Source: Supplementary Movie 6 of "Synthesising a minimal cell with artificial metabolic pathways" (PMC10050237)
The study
The authors build cell-like giant unilamellar vesicles (GUVs), with no living cells. Glucose oxidase makes H2O2 from D-glucose; peroxidase uses it to polymerise aniline on the vesicle surface. They study how this chemistry affects the membrane.

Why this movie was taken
It is an additional example of the full system, with several GUVs targeted in one field. GUVs are AOT + cholesterol (9/1), with 100 mM sucrose inside and 100 mM fructose outside, in a bath containing AOT, aniline and both enzymes. A micropipette supplies 100 mM D-glucose with AOT and SDBS + cholesterol micelles; a second gives a counter flow. Injection is first applied to two GUVs at about 0 s, and re-aimed at about 38 s to include another GUV. Single phase-contrast view, 40x objective, no fluorescent marker. White arrows are added by the authors to point out vesicles. The clock (upper left) gives seconds since injection started, 0 to 58 s in the frames checked; frame interval not stated. Scale bar 10 µm.

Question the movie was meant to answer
How do the targeted vesicles respond over time to the injection, and do different vesicles respond alike?

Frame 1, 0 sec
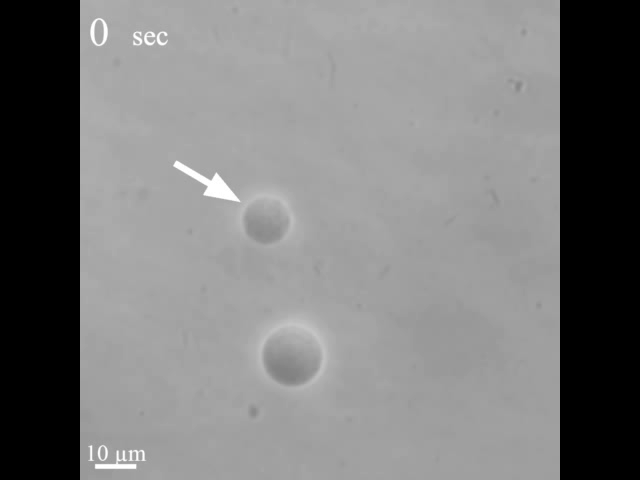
These two giant vesicles are non-living model cells, each a bilayer of the anionic surfactant AOT with cholesterol around a sucrose solution. The enzymes work in the bath: glucose oxidase turns glucose and oxygen into H2O2, and peroxidase spends that H2O2 oxidising aniline. In related work, sulfonate-bearing AOT vesicles and SDBS micelles act as templates for polyaniline [PMC6635843], so the product should form on the membrane, and fed AOT vesicles divide rather than only grow when cholesterol is in the bilayer [PMC9224789]. Glucose is missing until the pipette delivers it, so injection acts as the switch. The same stream carries AOT and SDBS–cholesterol micelles, possible building material for the bilayer. If membrane area increases faster than enclosed volume, a sphere should become floppy and deform; the experiment tests whether this happens, and whether vesicles respond alike.

At injection onset, both vesicles are still at rest. They are smooth spheres about 11 and 14.4 µm across, without visible buds or tubes, so neither has obvious spare membrane. Sucrose inside and fructose outside are equally concentrated but not equivalent: the authors use the fructose bath to inflate the vesicles, presumably because fructose crosses the bilayer more readily than sucrose and water follows, so volume may grow as well as area. Their dark interiors against the bath show that the denser-refracting sucrose is retained, so the membranes are sealed. No deposit is evident on either surface, though a thin polymer layer could escape phase contrast.

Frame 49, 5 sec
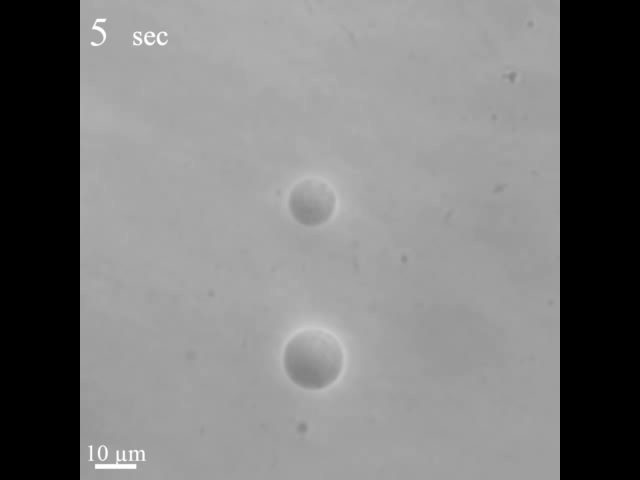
Neither vesicle has responded visibly in its membrane after five seconds; so far they are only being carried by the flow. Both barely move in the first second, then drift, the smaller about 12 µm and the larger about 5 µm. Suspended particles travel the same general way, so this is passive transport. The unequal speeds probably reflect the local flow and each vesicle's depth or drag, and need not mean different chemistry.

Both stay round, with unchanged diameters within measurement error and no buds or tubes. Any area added so far is therefore too small to make them visibly floppy. Their interiors also remain dark, so the sucrose is still held and the SDBS in the stream has not opened the bilayers. Glucose probably begins to arrive with this flow, but H2O2 must build up, aniline must be oxidised and surfactant must insert before the shape could change. A lag is therefore expected, though these frames cannot show whether the reaction has begun.

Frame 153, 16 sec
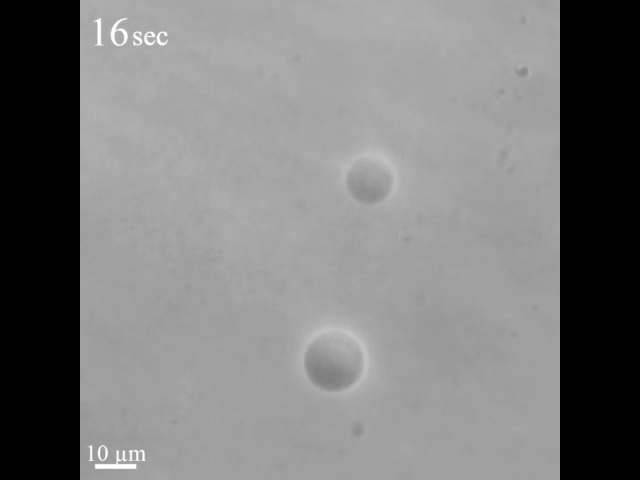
Sixteen seconds into injection, neither vesicle has changed shape, so any chemistry on or growth of the membranes is still hidden. The flow carries the smaller vesicle about 15 µm and the larger about 5 µm, mostly after 11 s, and a nearby particle drifts the same way, so this is still transport rather than a response.

Both outlines remain circular, with diameters near 11.2 and 14.4 µm. In a vesicle of fixed volume, less than 1% extra area would be enough to make it visibly elongate, so the bilayers have probably gained very little surplus area. Growth matched by water entry could keep them round, but the steady diameters limit it to a few percent. Flattening along the viewing axis cannot be excluded.

The interiors stay darker than the bath, so most of the sucrose is still held; the smaller one looks slightly paler, which a focus shift could explain. The lag probably covers H2O2 build-up and early polymerisation, but slow delivery of reagents by the stream would look the same.

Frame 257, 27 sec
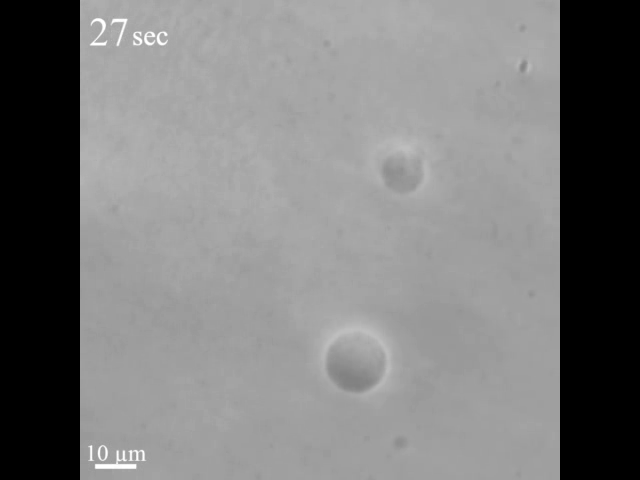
The smaller vesicle is the first to show a probable membrane response, while the larger one still behaves as a taut sphere. The smaller stays round until about 23 s. By 25 s its interior is uneven, and by 27 s its upper margin has become indistinct around a pale patch, while its sharply outlined body has narrowed from about 11.2 to 10.1 µm. Lumen leaving a body that stays sharp and dark has most simply moved into a bulge above or below the focal plane. The membrane has probably gained area relative to the volume it encloses, through micelle uptake, polyaniline-assisted AOT insertion or both, and is budding along the viewing axis. Inward bending, a focus shift and local surfactant solubilisation are not excluded. The remaining dark lumen argues against complete sucrose loss.

The larger vesicle keeps its outline and contrast and widens only from about 14.4 to 14.6 µm. If that is not focus, its volume has risen about 5% without leaving spare membrane, so any area growth may so far be matched by water entry. It may also receive less of the stream. Both still drift with the flow, so unequal exposure remains likely.

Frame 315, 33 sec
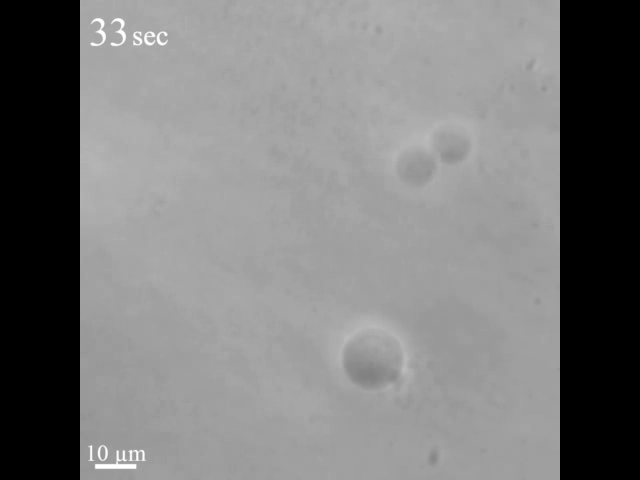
The smaller vesicle has turned into two nearly equal spheres, most simply explained by budding of one membrane into two compartments along the viewing axis. A second zone overlaps the body at about 28 s, and by 29–30 s the sharp compartment is already a round 9.8–10 µm sphere. Its partner then slides out from behind it, visible at its edge by 31 s, and by 33 s both are round, dark, about 9.5 µm wide and barely touching. Equal division at constant volume would need about 26% more membrane and give 8.9 µm spheres. These are larger, so the pair holds roughly 20–40% more volume and 40–55% more membrane than its 11.2 µm parent. The bilayer has probably grown by taking up surfactant and cholesterol while water entered, as the fructose bath is meant to allow. A second vesicle hidden below is possible. A thin neck may still join them, so fission is unproven.

The larger vesicle stays round and near 14.6 µm, but gathers small irregular material on its downstream lower flank from about 29 s, clearer after 31 s. This may be surplus membrane extruded as small buds or tubes, though polymer or trapped aggregates would look similar. The two vesicles thus differ in how they respond, not only in when.

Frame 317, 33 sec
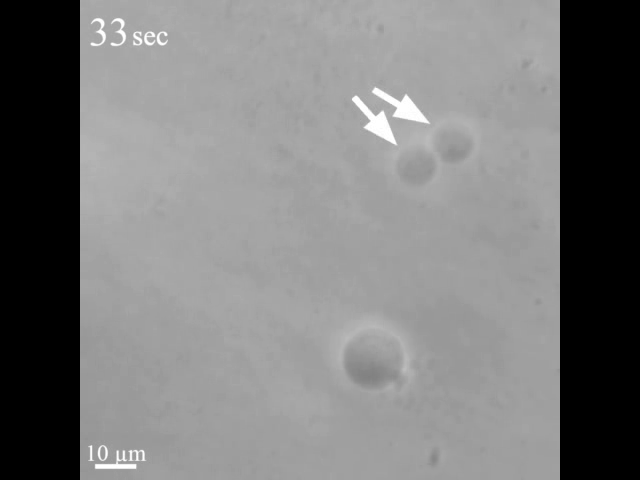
The smaller vesicle's two daughter-like compartments are beginning to move apart, in well under a second. Their diameters hold at about 9.5 µm, but their centres go from roughly 9.9 to 10.5 µm apart as the outer sphere shifts and its partner stays put. Two closed spheres, or spheres joined only by a thin, compliant tether, would behave this way, whereas a short stiff neck would hold them together. The shift is small, so complete fission remains unproven. The flow may supply the pull, while the neck would have been made by earlier membrane growth. Both lumens stay dark, so any scission in progress has not spilled much sucrose. The authors' arrows mark both spheres, suggesting they treat them as a division pair, but this adds no independent evidence.

The larger vesicle stays spherical near 14.7 µm, and the material on its lower downstream flank now shows as a more compact dark nub. It may be a small bud or a polymer–surfactant aggregate; phase contrast cannot tell which.

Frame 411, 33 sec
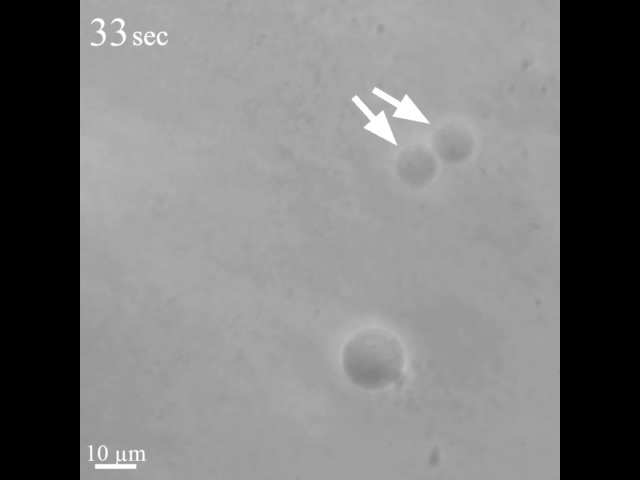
Nothing in the system visibly changed. The paired compartments, the larger vesicle with its flank nub, and even the loose particles in the bath all keep their places while the clock stays at 33 s. Earlier, the flow carried vesicles and particles together, so such complete stillness most likely means the movie is held here for the arrows, and little or no experimental time has passed.

The pair's apparent stability therefore says nothing about whether the neck is intact, whether sucrose is leaking or whether the membranes are still growing. The two compartments remain round, dark and about 9.5 µm wide, with centres about 10.5 µm apart, but this is the same moment seen again. The outer sphere's slide away over the preceding second or two, from about 5.5 to 10.5 µm between centres, was steady and so is real motion, but the sliding of two overlapping spheres does not show by itself that a neck has broken. Independent drift after the hold would favour complete fission, while movement as a pair would leave a connecting tether or adhesion possible.

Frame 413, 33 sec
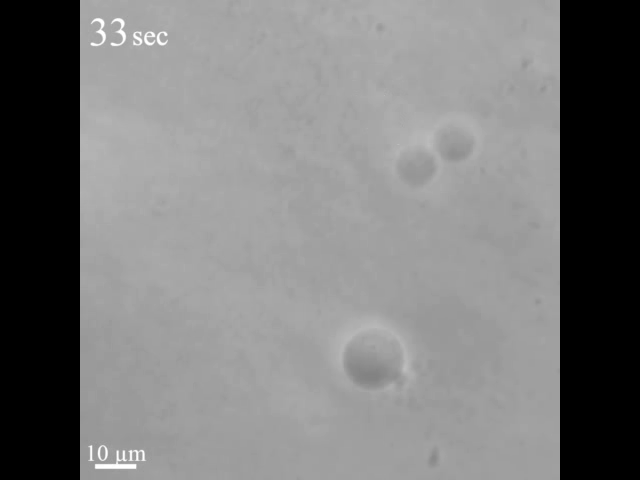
The vesicle system shows no clear shape change here: with the arrows gone the hold seems to have just ended, and the clock still reads 33 s. Both compartments derived from the smaller vesicle remain round, dark and about 9.5 µm wide, so they keep their sucrose and show no further growth or collapse. The outer one sits a few tenths of a micrometre farther from its partner, about 11 µm between centres, which continues the steady slide seen before the hold. A thin membrane tether could still join the two.

The larger vesicle stays spherical near 14.7 µm, with the same small nub on its downstream flank. That material has neither grown nor detached, so whether it is extruded membrane or a polymer–surfactant aggregate remains open. So little time has passed that this steadiness says nothing about whether polymerisation or surfactant uptake has stopped.

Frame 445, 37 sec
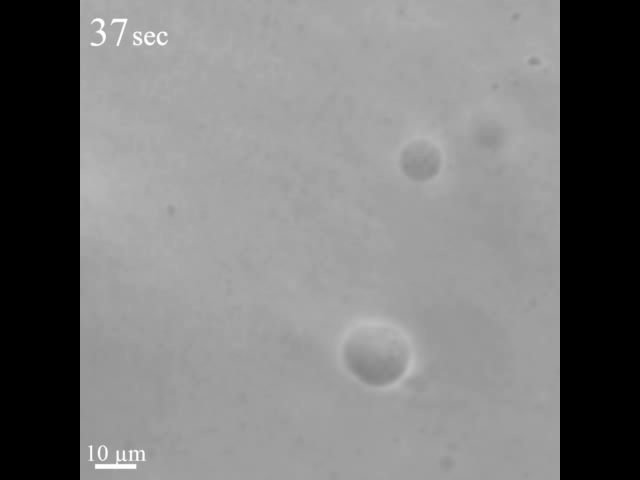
The smaller vesicle has now probably completed its division. Its two compartments separate steadily, from about 11 to 18 µm between centres, and the outer one also sinks or rises out of focus while its partner stays sharp. Such independent movement favours fission, though an invisible thin tether could still link them. The inner compartment stays round, dark and near 10 µm, so it resealed with its sucrose inside. The flow probably carries the outer one away.

The larger vesicle begins to lose its spherical shape after about 35 s, becoming lopsided and reaching roughly 16 by 14 µm. A prolate body of that size encloses about the same volume as the earlier 14.6 µm sphere, so its bilayer has probably acquired spare area and gone floppy; under 1% more membrane would suffice for this much elongation. Refocusing may exaggerate the widening but would not make a sphere lopsided. Its flank nub becomes indistinct, through defocus, dispersal or reabsorption. I earlier stressed that the vesicles differ in kind; this later deformation suggests that delay matters too.

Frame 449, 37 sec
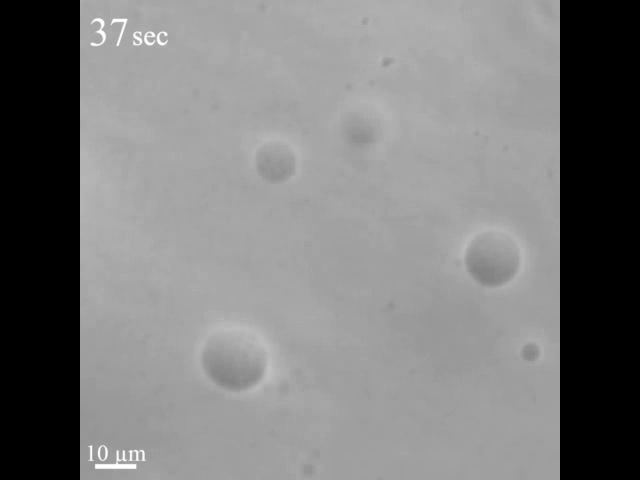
The experimenters are bringing a fresh model cell into reach of the chemistry. Everything in the field shifts together by about 34 µm within the same clock second, so the stage has moved rather than the vesicles responding. The newcomer is a smooth, dark sphere about 13 µm wide, with a companion of about 4.5 µm. Its membrane is sealed and shows no spare area. It makes a useful comparison because it sat outside the targeted area, though it shares the bath and may already have met diluted glucose and micelles.

Against this common shift, the outer product of the division moves about 4 µm farther from its partner, to roughly 22 µm, and remains out of focus. This further supports fission, although a long thin tether would be invisible. The larger original vesicle stays slightly blunted and near 16 µm wide, so its floppiness outlasts the move, while its flank material remains faint.

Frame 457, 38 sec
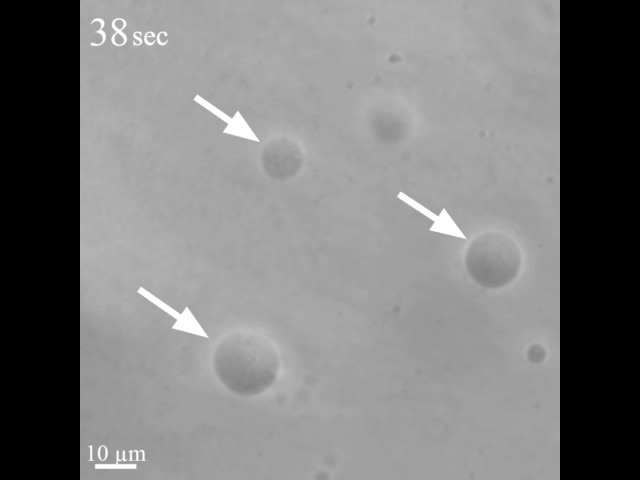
The two products of the smaller vesicle's division now behave as separate bodies. The outer moves about 7 µm and the inner only about 2 µm, so their centres end up nearly 27 µm apart. The inner keeps pace with a nearby particle, as passive drift would, while the out-of-focus outer one probably rides a faster layer of flow. A tether would have to be very long and compliant, so fission looks more likely still. The inner product remains round and near 10 µm; its slightly paler lumen could reflect some sucrose loss or a focus change.

The larger vesicle drifts about 3 µm, its width holding near 15.7 µm, with no further deformation. The material beside its flank now appears as a few faint, separate specks travelling with it: possibly small membrane buds shed from it, or polymer–surfactant aggregates.

The newcomer, marked as a target as injection is re-aimed, hardly moves and stays a taut 13 µm sphere, giving a baseline for its own response.

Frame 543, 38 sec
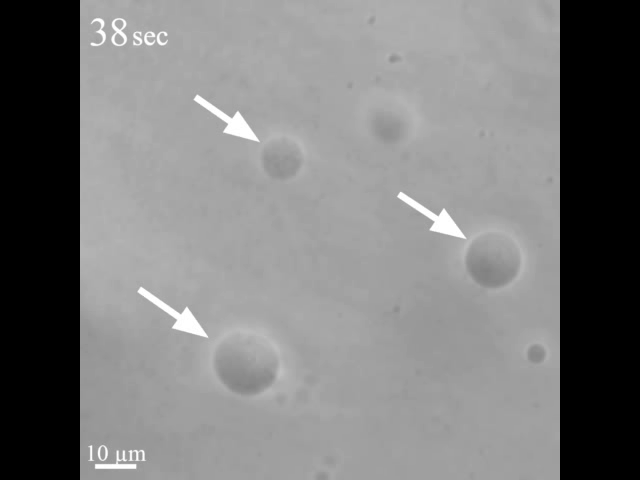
None of the model cells changed. All three marked vesicles, the unmarked out-of-focus division product and even the loose particles keep their places while the clock stays at 38 s, so the movie is most likely held again for the arrows. This stillness therefore says nothing about whether polymerisation, surfactant uptake or sucrose leakage is continuing.

The hold does fix a starting point for the re-aimed injection, with three membranes in different states. The inner division product is a resealed sphere near 10 µm with a rather pale lumen. The larger original vesicle is about 15.7 µm wide and slightly blunted, so it probably still carries spare membrane. The newcomer is a taut, dark 13 µm sphere with no visible surplus. If membrane growth under the stream drives the shape changes, the newcomer should become floppy or bud only after a lag, as the first two did, though diluted reagents already in the bath could shorten it.

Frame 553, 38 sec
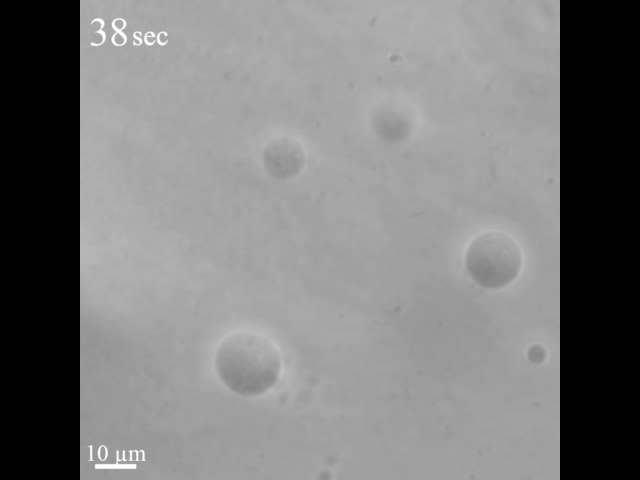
The flow is carrying the vesicles again, but no membrane has visibly changed shape: the hold has ended and the clock still reads 38 s. The out-of-focus division product drifts about 1 µm, its former partner about 0.5 µm and the larger original vesicle about 0.4 µm in the same direction, while the newcomer and its small companion barely move. This graded drift probably reflects each vesicle's depth and position in the stream. The two division products again move by different amounts, which fits fission, but the difference is too small to add much.

The inner product stays round near 10 µm with a pale lumen, and the larger vesicle stays near 15.7 µm with its faint specks alongside, so neither shows further growth or leakage. The newcomer remains a taut, dark 13 µm sphere. Its near-stillness suggests the re-aimed stream is not yet pushing it strongly, so its response cannot be judged yet.

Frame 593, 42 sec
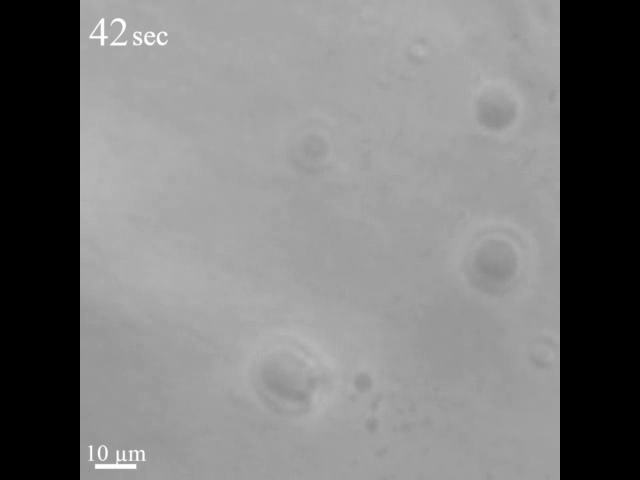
The larger original vesicle now appears to be shedding small membrane bodies from its flank instead of dividing equally. A dark nub reappears there by 39 s, and a roughly 4 µm body beside it moves from about 11–12 to 18 µm from the vesicle's centre by 42 s. The parent stops being round by 41 s, with a stretched body and flattened flank. The bilayer has probably gained enough area to bud repeatedly at one downstream site, where local delivery or flow may favour curvature. Aggregates drifting into focus, or local solubilisation by SDBS, remain possible.

The focal plane shifts at 42 s, so the ringed, narrowed lumens are no evidence of shrinkage or leakage. That refocus shows the outer division product round, dark and about 10 µm wide: it also resealed with sucrose inside. It now lies roughly 45 µm from its partner, strengthening fission.

The newcomer stays round and barely moves, with no clear response yet.

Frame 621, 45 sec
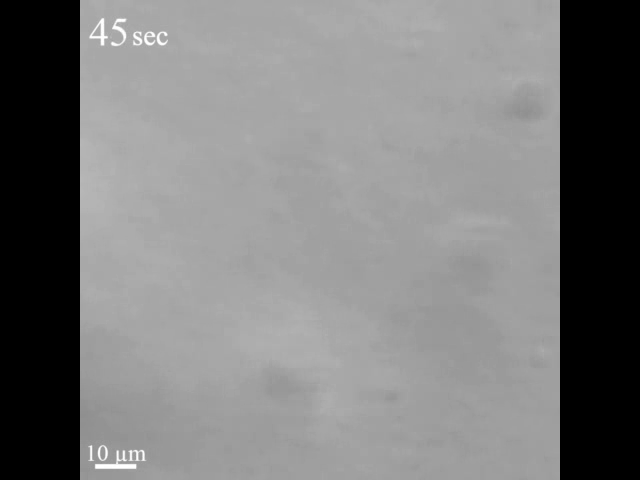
The larger original vesicle keeps remodelling on its downstream flank, probably because its bilayer still carries more area than a sphere needs. Its outline stays elongated from 42 to 44 s, then breaks into uneven dark zones, with a dark knob of roughly 3 µm beside it early in second 45. This fits new buds forming where earlier ones left, or one larger compartment bulging out above or below the focal plane; polymer–surfactant aggregates or local solubilisation remain possible, and focus drift blurs the detail. The 4 µm body already beside it moves from about 18 to 23 µm from the parent's centre, ahead of smaller specks, so it is probably free and carried by the flow.

The division products also separate further, from about 45 to 52 µm, the outer one staying round and dark. The newcomer stays round and nearly still, so its lag continues.

At the end every vesicle and particle smears and fades together, most likely from stage movement or refocusing, so this is no evidence of lysis.

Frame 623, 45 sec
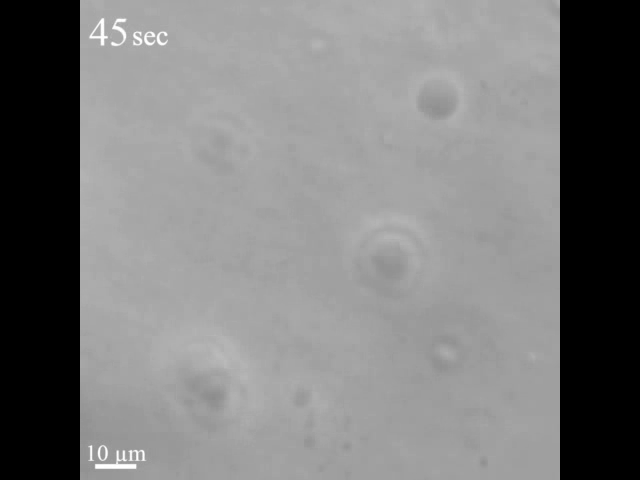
All the model cells have survived the blur intact, so it came from the experimenters moving the stage and not from lysis. Every vesicle and its attendant debris reappears displaced together by about 20 µm within the same clock second, with spacings nearly unchanged: the division products remain about 53 µm apart, and the 4 µm body stays about 23 µm from the larger original vesicle.

The larger vesicle still has uneven, overlapping dark zones inside a broad halo, which agrees with surplus membrane held as buds or as one larger compartment out of focus; defocus prevents telling which. The outer division product is a sharp, dark 10 µm sphere, so it still retains sucrose and a sealed membrane. Its former partner is now a faint ring at another depth, drawn out and with two dark patches where it had one, so it may be budding again; sucrose leakage cannot be excluded. The newcomer remains round, with rings and a paler rim that fit defocus, so it has not clearly responded seven seconds after re-aiming.

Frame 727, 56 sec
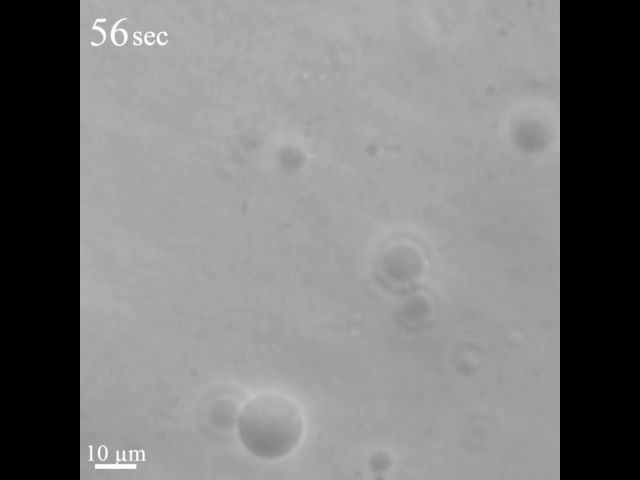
The newcomer has now responded by budding, so its lag after re-aiming was about 11–13 seconds, shorter than the first vesicle's 25 or so. It is nearly round at 49 s, with dark specks on its lower flank, bulges there by 51 s, and by 53 s carries a roughly 8 µm lobe beside a 12.5 µm body. At that moment these spheres hold about the original volume but need some 20–25% more membrane, which points to surfactant and cholesterol uptake running ahead of swelling. Diluted reagents already in the bath probably shortened the lag.

The inner product of the first division buds again. Its two lobes are distinct by 47 s, become spheres of about 9.4 and 7.3 µm and then separate to about 11 µm. Together they hold about a quarter more volume than their 10 µm parent, so water entered too. Its sister stays round and widens from about 10 to 10.5 µm, as slow inflation would give.

The larger original vesicle resolves by 47 s into two compartments that overlap along the viewing axis and then slide apart: one near 16 µm and one near 10.8 µm. Unequal division is likely, but their combined volume clearly exceeds the original, so strong swelling or a neighbouring vesicle is possible. Fission is unproven in all three pairs.

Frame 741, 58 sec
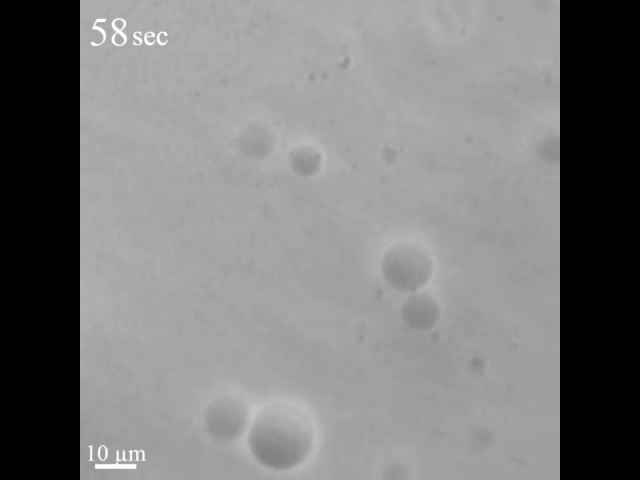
Two of the three pairs are now pulling apart, while the newcomer's pair still behaves as one unit. The compartments from the inner product of the first division go from about 11 to 13 µm between centres, leaving a clear gap. Those of the larger original vesicle go from roughly 12 to 14 µm and now barely touch. Their unequal drift favours fission, though thin tethers could remain. The newcomer's two spheres stay about 11.6 µm apart and drift together, so a neck or adhesion probably still holds them.

Sharper focus shows intact dark lumens in all three pairs, which argues against gross sucrose loss. It also gives their sizes: about 9.2 and 7.6 µm for the rebudded product, a quarter more volume than its parent, and about 12.2 and 9.1 µm for the newcomer, a tenth more. The larger pair, about 15.6 and 10.8 µm, holds roughly half as much again as its parent seemed to. Extra volume in every pair fits inflation through the fructose bath, though a neighbouring vesicle could explain part of the largest excess.

The targeted vesicles thus end with a similar response, probably driven by membrane growth outpacing inflation, but differ in lag, symmetry and separation.

